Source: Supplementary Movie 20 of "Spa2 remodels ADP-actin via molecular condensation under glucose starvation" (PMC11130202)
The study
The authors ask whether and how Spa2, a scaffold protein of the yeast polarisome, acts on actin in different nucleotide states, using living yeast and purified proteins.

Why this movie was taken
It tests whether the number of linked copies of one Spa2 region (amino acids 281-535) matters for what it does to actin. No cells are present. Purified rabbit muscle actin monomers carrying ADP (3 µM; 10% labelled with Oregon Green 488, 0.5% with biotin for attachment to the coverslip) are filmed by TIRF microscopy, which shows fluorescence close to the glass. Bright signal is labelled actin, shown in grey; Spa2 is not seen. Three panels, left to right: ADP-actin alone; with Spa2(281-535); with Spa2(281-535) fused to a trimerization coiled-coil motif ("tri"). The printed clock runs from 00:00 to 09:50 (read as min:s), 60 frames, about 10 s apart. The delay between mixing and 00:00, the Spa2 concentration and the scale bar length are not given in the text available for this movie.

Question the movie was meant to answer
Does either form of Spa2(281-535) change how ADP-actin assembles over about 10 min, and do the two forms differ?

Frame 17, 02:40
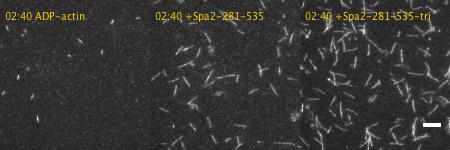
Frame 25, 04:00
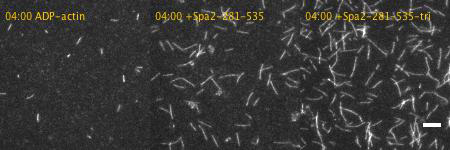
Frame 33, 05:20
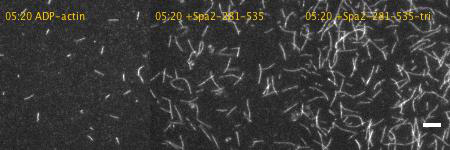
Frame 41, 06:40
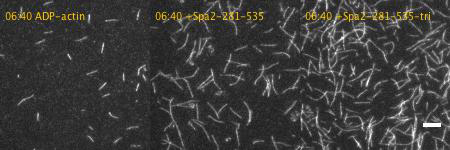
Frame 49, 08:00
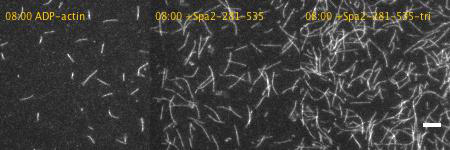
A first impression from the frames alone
Fans with a shared base arise at several sites, well before the brush at 07:20. Seen: near the lower edge, rods pile into a bright upright streak by about 01:40 to 02:30. By 03:20 to 04:10 it is a splayed group converging on a bright base. A second lower-edge group converges similarly, and the left-edge brush follows after 07:10. The early groups persist for minutes. Inference: repeated fans suggest a process rather than one chance landing. Trimeric Spa2 could gather filament ends, or one site could nucleate several filaments. Filament polarity is not visible, so an aster-like polar array cannot be claimed. Sticky surface spots remain possible.

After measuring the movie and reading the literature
Filament fans are not special to trimeric Spa2
Actin rods do gather into three lasting groups in one field with trimeric Spa2, only one of them a clear fan, but at equal crowding rods meet about as often without Spa2, so the groups need no special Spa2 activity; why the clearest fan formed is untested.

The tests that would settle cause, labelled Spa2 at the bases and two-colour polarity, cannot be run on this movie. What can be tested is whether such groups are special to the trimer. By count they are not, up to the density where controls exist.

Three groups are real in this one field, but only one is a clear fan. The right lower-edge site becomes a bright streak by frames 10-12, then a splayed near-parallel group, as dated. The left lower-edge site is a split bundle with legs both ways, cut by the image edge. The brush is the convincing fan; rods stand there by frames 40-44 and it fills out by 45-51.

I counted places where at least four arms meet, in equal windows at one pixel scale. At 1,100-1,400 px of filament the trimer had 3, untrimerized Spa2 7.7, and bare ADP-actin 4.5 and 8.0 in two movies. At 1,400-1,700 px the trimer had 8.5 and bare actin about 6. Randomly placed rods gave as many or more. The number of meetings follows crowding, and the trimer, as the paper reports, makes more filaments.

Some results go against this reading. Above 1,700 px the trimer had 18 hubs against 11 in the single bare window, and above 2,100 px, where the brush lies, there is no matched control. An earlier comparison with unequal areas showed bare Movie 21 much poorer than the trimer; matching area and scale largely removed that gap, below 1,700 px. The detector also undercounts the brush.

One event shows that Spa2 is not required. In bare ADP-actin in Movie 21, a star of about five arms appears within 90 s. Its new pieces are several micrometres long, far beyond growth at the plotted rate. This is one star, in 1 of 5 bare panels, two of which were too sparse ADP-actin and one sparse ATP-actin. Groups also form with untrimerized Spa2 in Movies 12 and 16.

How the groups here arose is inference. Streptavidin on the glass and 0.5% methylcellulose could capture or align rods; methylcellulose bundles actin alone at higher actin concentration, and a reviewer noted capture of short actins on coverslips. Long new pieces at the early sites suggest arrival, though swinging rods could mimic it.

Supp. Fig. 7d shows the same field, with lower-edge groups visible and unmarked. Figs 3 and 5 plot no convergence. A multi-filament Spa2 seed remains possible for the brush alone, at about 10%. Interest is low.

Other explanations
Oligomeric Spa2 crosslinks or holds rods: about 17%. For: trimer at 5 µM crosslinks; higher-order assemblies; hub excess in the densest frames. Against: 10 nM here; no excess at matched density below 1,700 px.
One Spa2 assembly nucleates several filaments at a shared base: about 10%. For: stronger nucleation (Supp. Fig. 7e); gradual brush growth; rods on bright dots in Movie 12, though with untrimerized Spa2. Against: over-long new pieces at early sites (swing caveat); b1 two-sided; counts as above. Not excluded for the brush.
Display or splice artefact: about 3%. Steady field; edge, scale bar and seam lie near the three sites.

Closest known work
Nearest opened: PMC11130202 (source): same samples and field; reports more nucleation at 10 nM and crosslinking at 5 µM, not fans. Left as new: only an unremarked arrangement that matched controls also show.
PMC2443286 (opened): methylcellulose above 0.2% bundles actin alone; same additive, but about 10 µM actin.
PMC2538570 (opened): Arp2/3 asters turned into stars by fascin; barbed ends outward on average, other proteins; polarity unknown here.
PMC4543927 (opened): lamellipodin oligomers bind filaments better and bundle near stoichiometric amounts; similar valency logic, no fans in the passages read.
PMC6838200 (abstract opening only): Spa2/Aip5 condensation.

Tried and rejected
First detector missed visible fans (crash). Second recovers b1, b2, the bare star and the Movie 12 hub at 4 arms, brush only 3; in a check the windows holding the bare star scored 3-4. A check compared unequal areas, scales and thresholds across movies; its raw trimer against untrimerized pairs at matched length were 2/6, 2/3, 3/8, 8/8. Replaced by the equal-area test. A check timed out after one simulated frame; simulations repeated in a check. Simulated rods cross freely at one mean length, so they overstate chance hubs if real rods exclude each other. Bare controls are older and longer-filamented. Frames of one field are not replicates. Movie 12's scale was not matched (no bar detected). The deciding tests, labelled Spa2 at bases and two-colour polarity, cannot be run.

